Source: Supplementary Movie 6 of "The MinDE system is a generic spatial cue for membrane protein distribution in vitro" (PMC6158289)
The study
The authors put purified MinD (a membrane-binding ATPase), MinE (which activates that ATPase) and ATP on artificial lipid membranes, with no cells, and test whether unrelated membrane-attached molecules are affected.

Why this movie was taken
It tests a lipid-anchored model protein in a closed, cell-like shape. A rod-shaped PDMS microcompartment is lined with a supported lipid bilayer and covered by air. It contains 1 µM MinD (30% EGFP-MinD) and 2 µM MinE (not labelled). Alexa647-streptavidin is held on the membrane by biotinylated lipids; it can diffuse sideways but hardly detaches. Both panels show the same compartment by confocal microscopy: left, EGFP-MinD (green); right, streptavidin (cyan), with brightness corrected for bleaching by histogram matching. The printed clock runs from 0 to 424 s over 80 frames, about 5.4 s apart. Scale bars 10 µm.

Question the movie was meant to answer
How are MinD and the anchored streptavidin distributed along the compartment over time, and is there any relation between the two?

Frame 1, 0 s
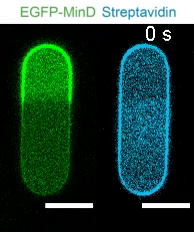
MinD and MinE here form a self-organizing reaction–diffusion system on the bilayer lining a rod-shaped chamber. From other work, ATP-bound MinD dimerizes, inserts its amphipathic helix into the membrane and recruits more MinD; MinE then binds it, stimulates ATP hydrolysis and releases it (PMC6803595). Freed MinD must exchange nucleotide before rebinding, so in closed rods the proteins can oscillate from pole to pole. Streptavidin has no known specific affinity for either protein. Because its biotinylated lipids let it diffuse laterally but hardly detach, the experiment asks whether MinDE can redistribute a molecule that can only move along the membrane.

At this moment MinD occupies one polar zone, about two-fifths of the roughly 32 µm rod, at the pole farther from the scale bars. It ends at a steep edge, beyond which the membrane holds little MinD, as expected if MinE keeps that region cleared, though MinE is unlabelled. Streptavidin lines the whole perimeter, but its signal across the chamber's interior, probably from the membrane floor, is weakest just inside the MinD border and strongest just beyond it. That hints at an inverse relation, yet streptavidin is also low toward the opposite, MinD-poor pole, and one frame cannot show whether it follows MinD or is simply uneven; a MinD switch to the other pole would test this.

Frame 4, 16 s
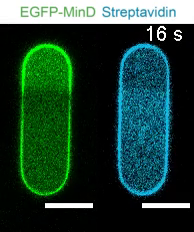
The MinD zone is now being dismantled from its edge while a new one is seeded in the opposite half, the start of a pole-to-pole switch. The old cap's edge retreats about 2 µm toward its pole and the cap itself dims, presumably because MinE-stimulated hydrolysis is releasing MinD. Over the same seconds MinD builds up on the far pole and adjoining side walls, faint at 5 s and a clear line by 10 s, probably as released MinD diffuses through the lumen, regains ATP and rebinds. This rebinding leaves MinD sparsest just beyond the retreating edge from 10 s on, so MinE's clearing is now probably strongest there.

Streptavidin's weak zone shrinks with the cap, and its stronger signal advances into membrane MinD has just left. This moving boundary favours a real inverse relation over fixed unevenness. Near the far pole streptavidin does not change measurably, although MinD is already rebinding there, so sparse new MinD does not quickly displace it.

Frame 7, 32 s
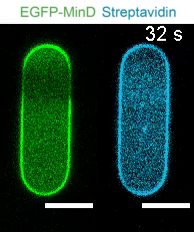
MinDE is now well into its pole switch, with the old MinD zone collapsing while the new one consolidates. The old cap retreats steadily by about 5 µm, near 0.3 µm/s and over twice its earlier average, leaving MinD mainly on the polar curve. Meanwhile MinD builds up fairly evenly along the side walls and pole of the opposite half, probably because rebinding MinD recruits more. The new zone's border sharpens but hardly advances, so the MinD-poor gap widens to about 6 µm, probably the stretch where MinE is clearing fastest.

Streptavidin's strongest signal shifts with that gap, from mid-rod toward the retreating cap. Its floor signal falls in the mid-rod stretch where the new MinD border forms, but hardly changes toward the far pole, although MinD has rebound there too. Because streptavidin stays anchored, it probably slides laterally across the forming border, whether crowded out or pushed, rather than thinning wherever MinD arrives. Its rim shows the same shift more weakly, so the redistribution is partial.

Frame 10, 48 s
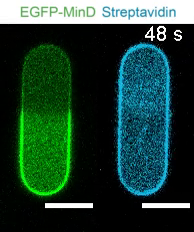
MinDE has finished emptying the old pole, and the new zone is now both filling and starting to be eroded from its edge. MinD on the old polar curve fades largely in place, faint by 37 s and nearly gone by 43 s. Meanwhile MinD thickens on the opposite pole and side walls, probably because released MinD rebinds and recruits more there. The new zone's border pulls back about 2 µm toward its own pole by 48 s, mostly after 43 s, a sign that MinE is probably already gathering at that edge for the next reversal.

Streptavidin's floor signal is now strongest in the MinD-poor stretch beside this border and drops on the MinD side, so its peak has turned back with the edge. It also recovers at the emptied pole, where its rim looks slightly brighter, but less than near the border, although MinD is low in both places. Simple exclusion at equilibrium would even these out; slow lateral diffusion, or transport by the moving MinD front, could explain the difference.

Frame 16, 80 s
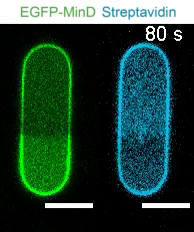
MinDE has begun its return switch: MinE probably erodes the MinD zone from its edge while released MinD starts a new zone at the pole emptied earlier. The edge retreats about 5 µm, slowing from roughly 0.2 to 0.1 µm/s, yet the emptied pole stays nearly bare until 69 s. Much of the MinD freed early probably rebinds inside the surviving zone, which stays dense. Then MinD abruptly lines the polar curve and side walls at 75 s and brightens by 80 s as the old zone dims, suggesting cooperative recruitment once enough binding-competent MinD is available. The opposite pole was seeded near 5–10 s, so this half-cycle takes about 65–70 s.

Streptavidin's rich stretch lengthens behind the retreating edge, and its signal is lowest on the MinD side, especially just inside the border; deeper in, toward the pole, it starts to fall only as the border approaches. This second, reversed sweep strengthens the inverse relation. The contrast sharpens at the edge, consistent with lateral displacement by dense MinD, but exclusion and active transport remain unresolved. The newly seeded pole shows no measurable streptavidin loss.

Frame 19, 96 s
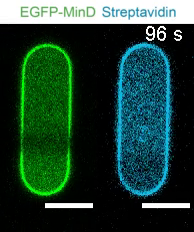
MinDE is midway through its return switch, with the new MinD zone filling while the old one is taken apart. MinD on the reseeded pole and side walls brightens and spreads to mid-rod, almost to where the old border stood at 80 s, so MinD is rebinding membrane it left only recently. The old zone dims throughout and its edge retreats about 3.5–4 µm, speeding up from roughly 0.2 to 0.25 µm/s. That fits a self-reinforcing loss: as MinD thins, MinE per remaining MinD probably rises. Between the zones lies a MinD-poor gap of about 4 µm, probably where MinE clears fastest, narrower than in the first switch.

Streptavidin's peak follows this gap toward the old pole, where its trough is carried along ahead of the retreating edge. In the refilling half its floor signal falls in the mid-rod stretch, while the reseeded pole itself stays unchanged despite 20 s of MinD build-up. Its rich band is broader than the gap and reaches into the refilling zone, so streptavidin probably lags behind MinD, or sparse MinD displaces it only weakly.

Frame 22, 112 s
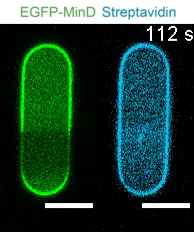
MinDE is close to completing its second pole switch, as the old zone collapses onto its pole and the new one consolidates. The old zone's edge retreats about 3–3.5 µm by 107 s, at roughly 0.3 µm/s, slightly faster again. By 112 s the remaining MinD is also dimming in place on the polar curve and fades out along the side walls. This continued acceleration fits the self-reinforcing loss I suggested. The new zone brightens, probably because released MinD rebinds there, but its border stays just past mid-rod and sharpens, so the MinD-poor gap widens to about 8 µm. MinE probably keeps MinD from advancing there.

Streptavidin's floor signal falls further in the refilled half, mainly just inside the MinD border and only slightly toward the reseeded pole, and recovers toward the old pole. Its rich band, which overlapped sparse MinD at 96 s, now ends near that border. Either streptavidin has caught up after a lag or MinD has become dense enough to displace it. Its peak stays beside the new border rather than chasing the retreating edge, suggesting that the accumulating MinD zone holds it there.

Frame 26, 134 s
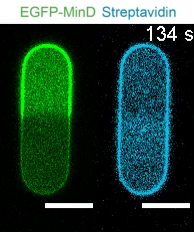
MinDE finishes its second pole switch and begins to erode the freshly built zone. MinD on the old polar curve fades in place, thin by 118 s and down to a trace by 123–129 s, while the opposite zone brightens, probably by taking up released MinD. Its border barely moves until about 123 s, then retreats roughly 2 µm by 134 s, gaining speed, presumably as MinE accumulates there. The first switch also started its next retreat about when the old pole emptied. That point now falls some 80 s later, somewhat longer than the 65–70 s between seedings.

Streptavidin is again scarcest just inside the MinD border and richest just beyond it, and this step follows the border as it retreats. The step was already clear at 123 s, before most of the retreat, so continued rapid border movement is not needed to keep it. The emptied pole recovers less than the near-border stretch despite its low MinD, again consistent with slow lateral spreading, or with transport, rather than equilibrated exclusion.

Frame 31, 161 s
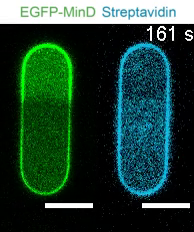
MinDE repeats the delayed handover of the previous half-cycle: the MinD zone is eroded from its border first, and only later does the emptied pole refill. The border retreats a further 3–3.5 µm, slowing from nearly 0.2 to roughly 0.1 µm/s, while MinD inside stays dense until it begins dimming near the end. The opposite pole stays nearly bare until about 150 s. MinD then lines its curve and side walls clearly by 155 s and brightens by 161 s, thinning toward the old border, again consistent with cooperative rebinding. This pole was last seeded at 5–10 s, so one full oscillation takes about 145 s, its second half slightly longer than its first.

Streptavidin's step keeps pace with the slowing border, scarcest just inside it, and its rich stretch extends into newly vacated membrane. That supports ongoing lateral redistribution, but does not separate exclusion from transport. Streptavidin at the reseeded pole shows no convincing further loss yet, so early MinD rebinding probably displaces it only weakly.

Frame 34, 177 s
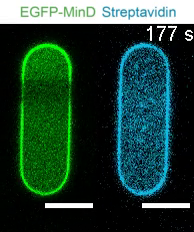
MinDE is midway through its third pole switch, with the old zone unravelling faster while the new one fills the opposite half. The old border retreats about 1 µm by 166 s, then roughly 3–3.5 µm more by 177 s, speeding up to about 0.3 µm/s as the MinD inside dims. This repeats the acceleration of the previous switch, as expected if MinE per remaining MinD rises. Meanwhile MinD brightens along the side walls and floor of the refilling half, up to about where the old border stood at 161 s. The MinD-poor gap of about 4–5 µm is therefore membrane emptied in this interval, probably where MinE is clearing most strongly.

Streptavidin's sharp step at the retreating border softens, so it probably lags behind the faster edge, or the thinning MinD displaces it less. Its trough is carried onto the old pole, where the signal keeps falling while MinD there is already fading. Its rich band stays broad around mid-rod, overlapping sparse new MinD as at 96 s, and the reseeded pole shows no measurable loss.

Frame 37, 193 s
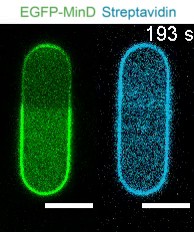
MinDE is nearly done with its third pole switch: the old zone has collapsed onto its pole while the new one consolidates. The old border retreats about 4 µm by 188 s, at 0.3–0.4 µm/s, at least matching the late speed of the previous switch; by 193 s the remaining MinD has dimmed in place to a faint polar line. This pole was similarly faint at 37 s, so the collapse recurs after about 155 s, slightly longer than the 145 s between seedings. The cycle may be slowing, perhaps as ATP or active protein declines, but one comparison is weak evidence.

The new zone brightens, probably by taking up released MinD, and its border sharpens without advancing, so the MinD-poor gap reaches about 8 µm. Streptavidin's broad band becomes concentrated just beyond that border and declines on its MinD side. It also recovers across the emptying half, though less at the pole than beside the border. As at 112 s, the contrast re-forms beside a nearly stationary border, so it seems to need dense MinD there more than rapid border travel.

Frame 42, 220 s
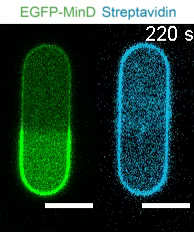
MinDE has ended its third switch and is now compacting the new MinD zone toward its pole. MinD on the old polar curve fades to a trace by about 199–204 s. As it does, the new zone's border begins retreating, about 75 s after the previous retreat began, and covers roughly 5 µm by 220 s at a fairly steady 0.2 µm/s. The zone meanwhile brightens along its rim and floor, so MinD released at the border probably rebinds deeper inside, where recruitment still outpaces MinE-driven loss. The emptied pole shows only a faint, thin line and no clear reseeding. Having last been seeded at 75 s, it has now gone about 145 s without a clear refill, so any slowing of the cycle remains undecided.

Streptavidin's step sharpens and travels with the border: it thins inside the denser MinD and stays richest just outside, with less toward the emptied pole. That fits lateral displacement strengthening with MinD density, but the border is also moving, so transport remains possible.

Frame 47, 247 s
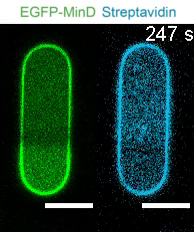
MinDE completes the delayed handover a third time: MinE probably keeps eroding the old zone at its border, but the opposite pole refills only late. The border creeps about 1 µm by 236 s, under 0.1 µm/s, while MinD inside stays dense, then covers roughly 2 µm more by 247 s as the zone dims. The emptied pole remains nearly bare until 231 s; MinD then lines its curve and side walls at 236 s and brightens quickly, again like cooperative rebinding. This pole was last seeded at 75 s, so its cycle took about 160 s. With half-cycles of roughly 65–70, 80 and 80 s, the first was short, rather than the system slowing steadily.

Streptavidin keeps a sharp step at the slow border, scarcest just inside and richest just outside, and its rich stretch follows the border's late retreat. Dense MinD thus sustains the contrast with little border travel. Streptavidin may be starting to thin near the reseeded pole, but only slightly.

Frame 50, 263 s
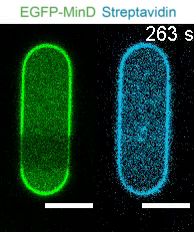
MinDE is midway through its fourth pole switch, with loss from the old zone outpacing its earlier creep while the new zone consolidates. The old border retreats about 5 µm, speeding up from roughly 0.2 to nearly 0.4 µm/s as MinD inside dims, the same acceleration seen in earlier switches and again consistent with MinE rising relative to the remaining MinD. MinD brightens across the refilling half, probably from released protein rebinding. Its new border sharpens just past mid-rod but stays put, so the MinD-poor gap widens from about 3 to nearly 7 µm, probably because MinE keeps rebinding MinD from building up there.

Streptavidin's step at the fast-moving border softens and its floor signal begins to recover on membrane the old zone has left, while still falling at the old pole. In the refilling half it falls around mid-rod but not further at the reseeded pole. Its broad rich band still overlaps the filling MinD zone, again suggesting a lag or weak displacement by sparse MinD. A small bright patch within the band stays put, so it is probably a local membrane feature rather than redistribution.

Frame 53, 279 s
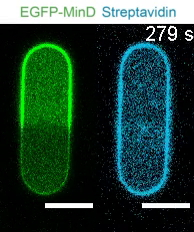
MinDE is finishing its fourth pole switch and turning at once to erode the zone it has just built. MinD on the old cap shrinks to the polar curve by 268 s, then fades in place to a thin line by 274 s and near trace by 279 s. This pole emptied similarly at about 118–129 s, so the cycle still takes roughly 155 s. Released MinD probably rebinds in the opposite zone, whose rim and floor brighten. That zone's border starts retreating as the old pole empties, covering about 1.5 µm, mostly after 274 s, presumably because MinE now accumulates there.

Streptavidin's broad band, which overlapped the filling zone at 263 s, begins to be cleared from inside the border and becomes concentrated just beyond it. Its recovery at the emptied pole remains weaker, consistent with slow lateral spreading or transport. The small bright patch is still in the same place, which supports a local membrane feature.

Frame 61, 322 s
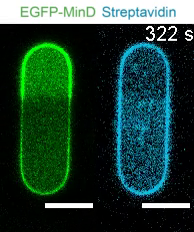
MinDE repeats the slow half of its cycle, with MinE probably eroding the MinD zone from its border long before the emptied pole refills. The border retreats about 5–6 µm, slowing from nearly 0.2 µm/s to under 0.1 µm/s. MinD inside first becomes denser, presumably because released protein rebinds there, and may be dimming slightly at the end. The opposite pole stays nearly bare until about 317 s; by 322 s MinD lines its curve and side walls, again consistent with cooperative recruitment. This pole was last seeded near 155 s, so its cycle took about 165 s, after cycles of 145 and 160 s. Successive half-cycles now run about 66, 80, 82 and 82 s, so most of that lengthening comes from the short first one.

Streptavidin's step sharpens and follows the border even as it slows, and its rich stretch lengthens across vacated membrane. The reseeded pole shows no clear new loss yet, so streptavidin depletion again seems to follow MinD build-up rather than precede it.

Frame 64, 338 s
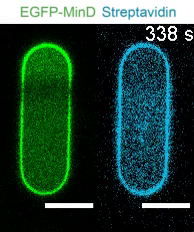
MinDE is midway through its fifth pole switch, and release from the old zone is accelerating while the new zone fills. The old border retreats about 4 µm, speeding up from roughly 0.15 to 0.3 µm/s, while MinD inside dims, again as expected if MinE rises relative to the remaining MinD. In the opposite half, MinD thickens on the pole and side walls and brightens the floor up to roughly where the old border stood at 322 s, leaving a MinD-poor gap of about 4 µm in newly emptied membrane. The system looked much like this at 177 s, giving a cycle near 160 s, so the slower pace persists without clear further lengthening.

Streptavidin's step, sharp at 322 s, softens as the border accelerates and MinD thins, while its broad rich band still overlaps the sparse new MinD. The reseeded pole shows no convincing loss, whereas the old pole keeps losing streptavidin as the trough is carried onto it. Lagging lateral diffusion or weaker displacement by sparse MinD could each explain the softer step.

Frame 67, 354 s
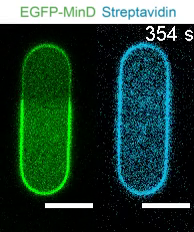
MinDE is nearly through its fifth pole switch: the old zone has collapsed onto its pole while the new zone consolidates. The old border retreats roughly 4 µm by 349 s, near 0.4 µm/s. The MinD left on the polar curve then dims sharply in place, to a faint line by 354 s, probably because MinE now outweighs the little MinD remaining. This pole was similarly faint at 193 s, so the cycle is still about 160 s, up only slightly from the 155 s between 37 and 193 s.

Released MinD probably rebinds in the opposite zone, whose side walls and floor brighten. Its border sharpens but barely moves, leaving a MinD-poor stretch of about 8 µm.

Streptavidin's floor signal falls mainly in the mid-rod stretch just inside the new border, changing little toward the refilled pole, and begins to recover toward the emptying one. Its broad peak still straddles the new MinD border, so lateral clearing there is incomplete and probably lags MinD build-up.

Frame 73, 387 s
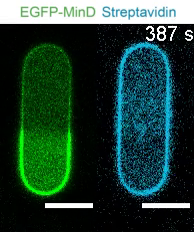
MinDE has finished emptying the old pole and is again compacting the remaining MinD zone toward its own pole. MinD on the vacated polar curve fades from a faint line to near trace by about 365 s. The opposite border is already retreating and covers roughly 6 µm by 387 s, at about 0.2 µm/s, slowing somewhat near the end. That zone's rim and floor brighten as it shrinks, so MinD released by MinE probably rebinds deeper inside. The comparable retreat began near 199 s, so the cycle remains about 155–160 s. The emptied pole, last seeded at 236 s, shows no clear refill.

Streptavidin's broad peak, which straddled the border at 354 s, resolves into a step by about 376–381 s: scarce inside dense MinD and richest just outside. This supports lateral displacement growing with MinD density, with some lag. The small bright mid-rod patch keeps its place whichever zone covers it, so it is a fixed local feature and not part of the redistribution.

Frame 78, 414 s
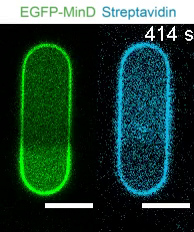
MinDE repeats its delayed handover once more, probably with MinE eroding the MinD zone from its border while the emptied pole waits for enough binding-competent MinD. The border creeps only about 2 µm by 408 s, near 0.1 µm/s, then retreats faster as the zone dims by 414 s. The opposite pole stays nearly bare at 392 s. MinD faintly lines its curve and side walls at 398 s, is clear by 403 s, and then thickens along the side walls toward mid-rod, again consistent with cooperative recruitment. This pole was last seeded at 236 s, so its cycle took about 165 s. Half-cycles have stayed near 80–85 s since the short first one, and poles have emptied every 155–160 s throughout, which argues against gradual slowing.

Streptavidin keeps its step at the creeping border, scarce inside and richest just outside, while its rich stretch follows the border toward the old pole. It shows no convincing new loss at the reseeded pole, so depletion again appears to need denser MinD or more time. The inverse relation persists, but its mechanism remains unresolved.

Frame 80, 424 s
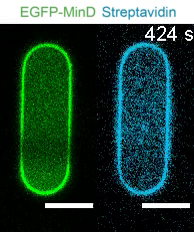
MinDE ends the movie midway through its sixth pole switch, with release from the old zone now outpacing recruitment while the new one fills. The old border retreats about 3.5–4 µm, near 0.35 µm/s against roughly 0.1 during the creep, as MinD inside dims along rim and floor. That again fits MinE rising relative to the remaining MinD. Released MinD probably rebinds in the opposite half, whose pole, side walls and floor brighten past mid-rod, leaving a MinD-poor gap of about 5–6 µm. The system was at a similar stage near 260 s, so the cycle remains about 160–165 s.

Streptavidin's step softens as the border accelerates and MinD thins. Its broad rich band still overlaps the filling zone, and any loss at the reseeded pole is too slight to be sure of. Across the movie, anchored streptavidin's peak swings back and forth through the middle third of the rod, opposite to dense MinD and a few seconds behind it, while each pole loses streptavidin only when a retreating dense zone is swept onto it. Neither pole ever becomes the richest place. Lateral displacement is the likely explanation, but these frames alone cannot prove exclusion or transport.

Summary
MinD and MinE form a self-organizing oscillator on the membrane lining this rod. From other work, ATP-bound MinD binds membrane and recruits more MinD, while MinE triggers hydrolysis and releases it; released MinD regains ATP before rebinding (PMC6803595). Here MinD began as a cap at the pole farther from the scale bars and moved to the opposite half, with old poles emptying by about 43, 129, 204, 279 and 365 s. A sixth switch was under way at 424 s. New zones were seeded at about 5–10, 75, 155, 236, 317 and 400 s. Poles emptied every 155–160 s throughout; seedings recurred after 145 s at first, then about 165 s. In each later half-cycle the zone's border retreated toward its pole, slowed, and then accelerated as the MinD inside thinned and the other pole refilled. Membrane-anchored streptavidin redistributed repeatedly, thinning just inside the dense MinD border and concentrating just beyond it.

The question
MinD alternates between the poles, and streptavidin is distributed inversely to it, following MinD by about one frame (5 s). The relation is plainest at 75–80, 156, 236 and 322 s, with streptavidin scarcest just inside the MinD border and richest just outside. The peak swings only between about 11 and 19 µm along the 32 µm rod, so neither pole becomes the richest place. Averaged over two cycles, and leaving out fixed bright patches, streptavidin is about 15–20% higher on the mid-rod floor than near the poles, with the same trend on the rim, while MinD is lowest at mid-rod. In Movie 7, a peripheral protein that can detach instead fills the emptied half up to its pole. The cause is answered only partly: this rod has no MinDE-free control. On flat membranes (Movie 5), removing MinD with vanadate lets a streptavidin gradient relax over minutes, so MinDE maintains it there. Histogram matching prevents comparison of absolute amounts.

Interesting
MinD erodes from the border for about 30 s, later 40–45 s, before the emptied pole refills quickly. Nucleation may need a threshold of binding-competent MinD, or residual MinE may hold the pole clear. The delay is well supported, its cause is not. Labelled MinE and altered MinD:MinE ratios would test this.

Streptavidin does not track local MinD alone. Just before reseeding, the emptied pole holds clearly less than the stretch beyond the border (about 0.9–1.0 against 1.2 of the mean), although MinD is equally low in both. A refilling pole keeps its streptavidin for over a minute and loses it only as the dense zone contracts onto it. Simple equilibrated exclusion would not predict this; slow diffusion under MinD, or a moving diffusion barrier as proposed from flat-membrane work (PMC6803595), could. I am fairly sure of the pattern. FRAP inside and outside the MinD zone, and stopping the oscillation in a rod, would help.

Streptavidin's step is softer when the border moves fastest and MinD thins than at slow borders beside dense MinD. Displacement may depend on MinD density, or streptavidin may lag. I am fairly sure of the trend, but density and speed change together. Varying them independently, with calibrated intensities, would separate them.

